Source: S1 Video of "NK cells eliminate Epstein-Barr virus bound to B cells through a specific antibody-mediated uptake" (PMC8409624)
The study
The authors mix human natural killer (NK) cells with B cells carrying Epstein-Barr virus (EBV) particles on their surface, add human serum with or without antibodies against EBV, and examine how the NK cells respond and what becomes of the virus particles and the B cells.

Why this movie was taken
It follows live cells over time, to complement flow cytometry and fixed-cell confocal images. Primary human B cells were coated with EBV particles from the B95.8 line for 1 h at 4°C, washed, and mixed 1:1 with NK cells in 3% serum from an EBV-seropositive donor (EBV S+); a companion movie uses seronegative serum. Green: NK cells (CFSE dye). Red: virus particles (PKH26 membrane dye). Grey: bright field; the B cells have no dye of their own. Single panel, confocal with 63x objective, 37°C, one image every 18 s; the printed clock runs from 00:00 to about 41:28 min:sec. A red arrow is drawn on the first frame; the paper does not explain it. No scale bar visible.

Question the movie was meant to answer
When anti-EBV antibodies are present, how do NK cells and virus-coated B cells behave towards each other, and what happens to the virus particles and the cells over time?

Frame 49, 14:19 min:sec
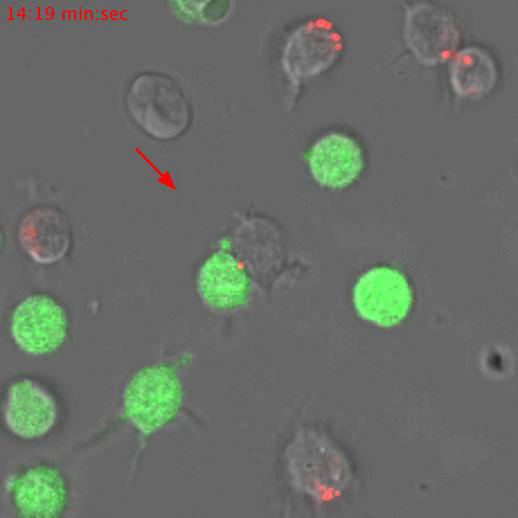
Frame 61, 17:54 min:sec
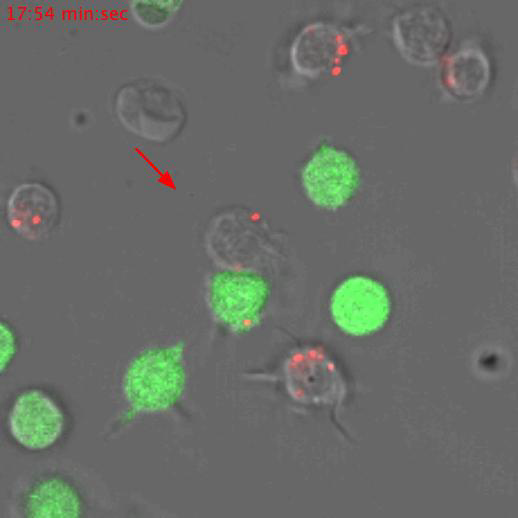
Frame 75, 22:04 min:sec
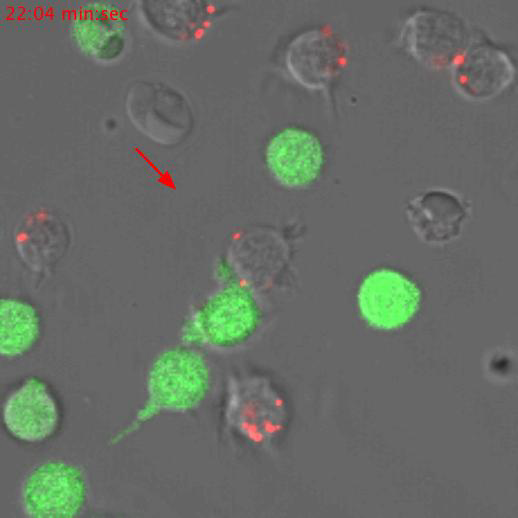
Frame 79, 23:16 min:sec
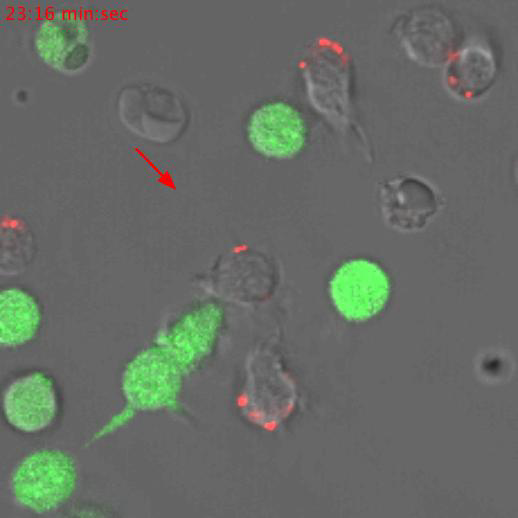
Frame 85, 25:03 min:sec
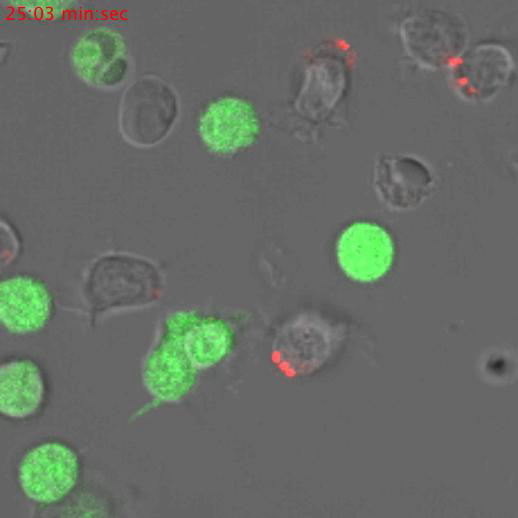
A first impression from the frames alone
Virus appears at the NK rear that faces another NK cell, then at the NK-NK border. Seen: PKH26 spots lie on the side away from the B cell at 17:36, 17:54, 19:59 and 22:22. At 19:59 the spot sits near the root of a faint strand running toward the NK neighbour. At 23:34 a spot sits at the NK-NK border. Generic rearward flow to the uropod would put virus at the rear, but this rear is also the side linked to another NK cell. Inference: captured immune complexes may be carried to, or passed along, an NK-NK contact. The route from the B-cell interface is not seen, and continuity of one particle is unproven.

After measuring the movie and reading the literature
Captured virus seen at NK cell's far side
In one natural killer cell that had touched a virus-coated B cell, virus later showed on the opposite side, but it did not keep facing the neighbouring killer cell and nothing shows it being handed over.

What cannot be tested comes first: with one optical slice every 18 s, no virus spot can be followed from the B cell to the NK cell's rear, and crossing between two NK cells cannot be proved or excluded. Everything below concerns one NK cell in one movie.

NK cells strip antibody-coated EBV from B cells. The first reader saw virus on the far side of an NK cell and at its border with another NK cell, and suggested that virus may be sent to or along NK-NK contacts.

The rear spots are real. They occur in frames 59-62, 68 and 76, faintly in 58, mostly as bright as spots at the B-cell contact; 76 is dimmer. They are also a change: in frames 1-57, all 37 spots on or beside this cell were on the B-cell half and none at the rear. With seronegative serum no NK cell carried a spot, while B-cell spots were found.

The neighbour-directed part is weak. Only 2 of 7 rear spots point straight at the other NK cell; in 58-62 the spot lies between that cell and a second coated B cell, with the NK bodies apart. The seam spot lasts one frame.

Later frames mostly speak against a relay. No red is detected over the touching NK pair in 81-120, though this also means the first cell's own virus was out of view. At 131-140 that cell, followed by eye, carries one or two spots. Three of 13 positions (frames 131-132) still lean toward the second NK cell, which counts against me; the other ten, in 133-140, lie away from it. The second NK cell shows red only where it touches a coated B cell itself.

The best account is ordinary: virus captured at the B-cell contact was moved over or into this NK cell and came to lie at the rear or in ruffles. Positions are seen; transport, uptake and receptor are inferred. The second B cell as source is a serious rival, at about one in five.

The paper reports capture and partial delivery to endosomes and lysosomes (Figs 5, 7). All seven figures were viewed and the text of S1-S5 read; none describes rear position or NK-NK transfer. Fig 5B shows adjoining virus-bearing NK cells, each also touching B cells. The nearest paper opened, on HIV-1 Gag at T-cell uropods (PMC2965768), makes this a small new case of a known kind. A relay test needs fast 3D imaging with two NK colours.

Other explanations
(a) Rear virus came from the second coated B cell (B2) or a free particle: about 0.20. For: nearest B2 red 32-59 px away in 58-62; B2 processes reach toward NK1; in 5 of 7 frames the spot is between NK2 and B2 directions. Against: no red seen on those processes or in the gap; 68 and 76 are on the other flank.
(b) Directed carriage to, or relay across, the NK-NK contact: about 0.07. For: 2 of 7 rear spots within 6 degrees of NK2; 1 frame (80) near the seam; frame 131-132 spots within about 50 degrees of NK2. Against: 0 of 40 frames (81-120) with red detected over the pair or seam; 0 spots seen in NK2 other than at its own B-cell contact; 10 of 13 late positions away from NK2. The blank frames are weak evidence, since NK1's own virus was then also out of the slice.
(c) B-cell-borne virus above or below NK1, projected onto it: about 0.05. Against: B1 is on the other side, and B2 is separated by a visible gap.
(d) Noise, bleed-through or compression: about 0.03. Against: four consecutive frames, peaks like interface puncta, none of the call-8 hits on the brightest green round cell.

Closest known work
Nearest opened: PMC2965768 (passages): HIV-1 Gag patches move to the uropod of polarised T cells, and infected cells contact targets preferentially by Gag-laden uropods. Same: viral material at a lymphocyte rear that can touch other cells. Differs: virus made by an infected T cell, with uropod markers and contact counts. Left as new: rear position of captured EBV on 1 NK cell.
PMC8409624 (source, opened): same capture; no rear position.
Abstract openings only, not opened: PMC8541244 (Gag at T-cell uropod); PMC3777198 (Fc-receptor trogocytosed material taken into neutrophil cytoplasm); PMC4324967 (T cells carrying tumour membrane present it to fellow T cells).
No NK-to-NK relay of antibody-captured virus was found in nine searches, limited to PMC titles and abstracts.

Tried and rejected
Noise, bleed-through, repeated frames: rejected. Steady NK-facing bias: rejected as shown; mean -36 degrees for 7 autocorrelated positions, but -162 for 13 late ones, the latter loosely clustered (R 0.42). Passage into NK2: low-threshold search of 81-130 gave only weak hits in 6 frames (121-130), all in the right-hand cell. B2 as sole source: neither proven nor excluded. Pre-58 test used a hand-set guide path and "up" as the B1 direction. Automatic splitting failed once the NK cells touched (79-82), so the -94 degree value for frame 80 is discarded and that frame judged by eye.

